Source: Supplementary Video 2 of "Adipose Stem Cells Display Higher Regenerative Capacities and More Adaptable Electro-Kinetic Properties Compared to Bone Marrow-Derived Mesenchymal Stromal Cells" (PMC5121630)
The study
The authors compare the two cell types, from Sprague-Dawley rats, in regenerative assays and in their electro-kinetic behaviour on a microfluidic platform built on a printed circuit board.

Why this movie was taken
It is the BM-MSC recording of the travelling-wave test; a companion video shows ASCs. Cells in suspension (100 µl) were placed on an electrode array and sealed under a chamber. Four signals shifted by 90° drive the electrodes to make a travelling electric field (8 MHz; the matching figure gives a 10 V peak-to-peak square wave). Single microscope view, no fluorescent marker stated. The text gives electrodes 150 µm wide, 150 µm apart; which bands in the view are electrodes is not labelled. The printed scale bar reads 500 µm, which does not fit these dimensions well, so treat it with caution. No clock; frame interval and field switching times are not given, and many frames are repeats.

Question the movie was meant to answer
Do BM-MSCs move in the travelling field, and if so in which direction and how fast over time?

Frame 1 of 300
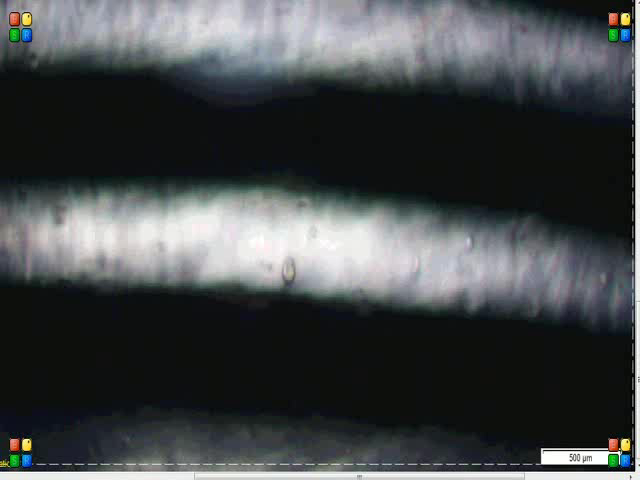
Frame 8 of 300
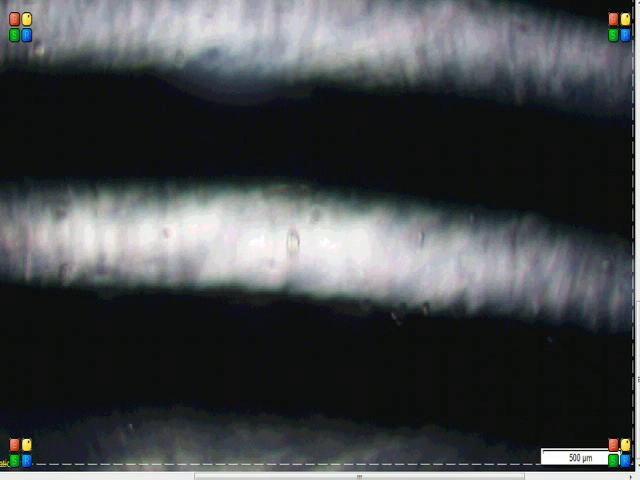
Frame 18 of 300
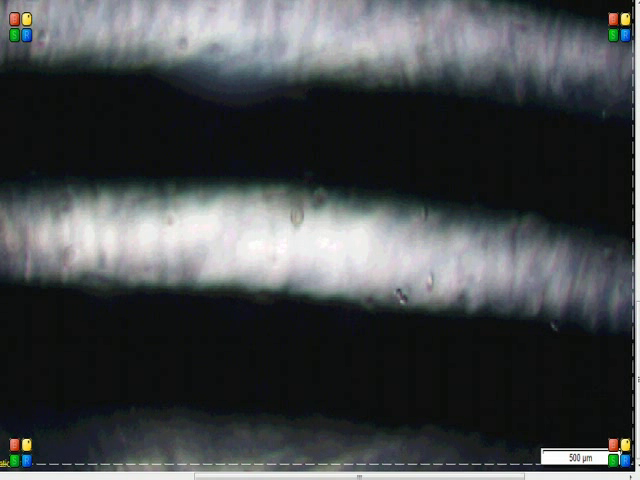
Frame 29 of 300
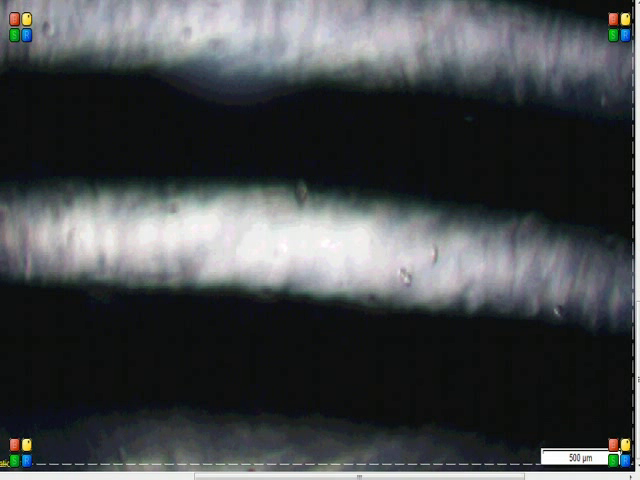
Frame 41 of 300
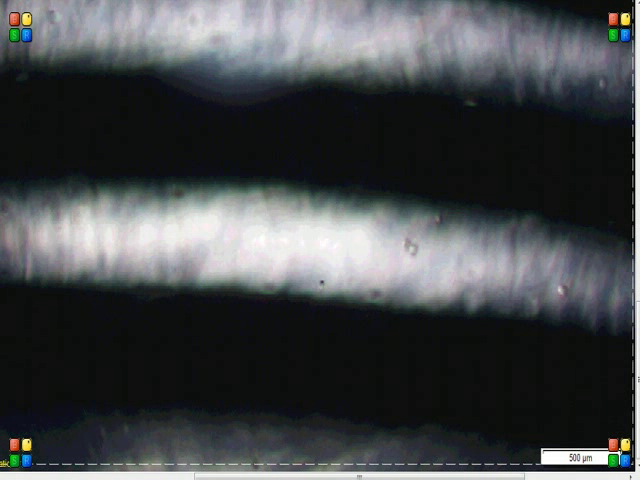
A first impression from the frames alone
BM-MSCs move both ways at once across the array: sharp cells forward, some blurred bodies backward. Frames show: sharp-edged bodies cross the central band forward throughout, while faint, blurred bodies on the same band drift slowly backward. Sideways drift tends to reverse together with forward motion. Established: a travelling-wave force fades with height above the electrodes, and fading alone would slow a cell without reversing it; a force reversal would need a different dipole phase. Inference: the cells probably ride a sheared, recirculating flow in the sealed chamber, with any travelling-wave force added to it. The background describes field-driven transport only, so forward cell speed may not be a clean dielectric readout.

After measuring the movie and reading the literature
Stem cells drift both ways over the electrodes
In a movie of bone-marrow stem cells said to travel only one way under a travelling electric field, roughly 30 of 65-75 tracked bodies over the central band drift slowly backward, and four clear single bodies turn from forward to backward; liquid circulating in the sealed chamber is the likeliest but untested cause.

What cannot be tested comes first. The files hold no inert beads, no marked field-off period and no height information, so the cause of the motion is inferred.

The movie was made to show bone-marrow stromal cells carried by a travelling field, and the paper says they 'always traveled in the planned direction'. The pixels disagree. I found 98 forward and 46 backward tracks, against 2 and 2 in time-shuffled images. Over the central band there were 41 forward and 40 backward tracks; after joining fragments and allowing for bodies detected twice, about 36 forward and 28-37 backward bodies. Backward bodies are faint, so their share depends on the detection limit: 27 against 7 among the most contrasted tracks, and only 3 in an earlier strict analysis. Both directions occur in every part of the recording, so a reversed field is unlikely. The effect is uneven: 6 of 49 tracks run backward in the top band and 0 of 14 in the bottom.

Backward bodies look larger, and this holds at matched contrast. Normalised edge sharpness does not differ, so 'sharp forward, blurred backward' is a trend. The reversing sideways drift mostly reflects tilted electrodes.

Four clean single bodies move forward, stop and drift back, at different times. All four look larger afterwards, one only slightly; three fade but one brightens. One body doing both argues against two classes of body with opposite electrical response. A change of height in a circulating liquid would explain it. Against a simple version of that idea, forward speed in the central band does not follow image size. An electrical force that changes sign with position also remains possible.

The companion movie of fat-derived cells had 0 backward of 14-15 forward tracks, although 11-12 of 12 artificial backward blobs were recovered. This does not differ from the top band here (p=0.32), so it is weak evidence of absence.

The paper's figures show only forward speeds for these cells; its frequency plot shows about 60 µm/s at a label of '0' MHz, which would fit drift unless the label means 1 kHz. Liquid streaming and recirculation over multiphase electrodes are known. What is new is narrow: this movie contradicts 'always', and forward speed in it should not be read as a cell property without a bead or field-off control.

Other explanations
1. The electrical force itself changes sign with position or height (travelling-wave plus ordinary dielectrophoresis near electrode edges). For: most backward tracks in the central band lie near its edges, and backward motion is uneven between bands. Against: turning points range from mid-band to edge, both directions lie within 40 px in 26 of 40 tracks. Not excluded without beads; about 25%.

2. Two kinds of bodies (cells v debris or dead cells) of opposite dielectric sign. For: backward bodies look larger at matched contrast, and body identity is unknown. Against: four single bodies do both. About 7% as the main cause.

3. Field or phase order reversed during recording. Against: both directions in every time block, turns not synchronous. About 1%.

4. Tracking, repeat-frame or reflection artefact. For: fragments and up to 9 duplicate pairs inflate the backward count. Against: shuffled control 2/2 v 98/46, continuous arcs in kymographs. About 2% as the whole explanation.

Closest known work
Nearest: PMC6190253 (opened, passages read): travelling-wave electrothermal flow; states that linear multiphase strip arrays usually give horizontal streaming parallel to the phase propagation, and shows reversal of a vortex with electrode cooling in a rotating field. Same: MHz phase-shifted field moves liquid, direction can reverse. Differs: rotating four-electrode device, not cells on a linear or ring array.

PMC6915365 (opened, passages read): review; travelling wave plus temperature gradient pumps liquid. Differs: no two-way cell tracks in the passages read.

PMC10145383 (opened, passages read): simulated 1- to 4-phase electrothermal pumps; cites flow of about 50-100 µm/s. Differs: simulation, no cells.

PMC12514429 (opened, passages read): recirculating electro-osmotic vortices imaged over electrodes with beads at kHz. Differs: other mechanism and frequency.

PMC10971919 (listing only, not opened): simulated dielectrophoresis with electrothermal flow.

Left as new: only the record that in this dataset the BM-MSC movie has two-way motion and turning bodies, contrary to the text. The kind of flow is known.

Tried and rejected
Strict detector (0.75): 3 backward interior tracks against 35 forward; lowered to 0.5 and checked by shuffling. Edge sharpness as a direction marker: no difference. 'All turning bodies fade': rejected, 3 of 4 clean ones do. Shrinking the size effect to a low-contrast artefact: rejected by contrast matching. Shear predicting forward speed from size in the central band: not found. Other flagged turns (99, 160, 186, 221, 268): not counted as clean. U-shaped path at x 450-520: identity through the dark gap unsafe. ASC detection below 0.5: noise in both directions. Absolute speeds: no clock, doubtful scale bar.

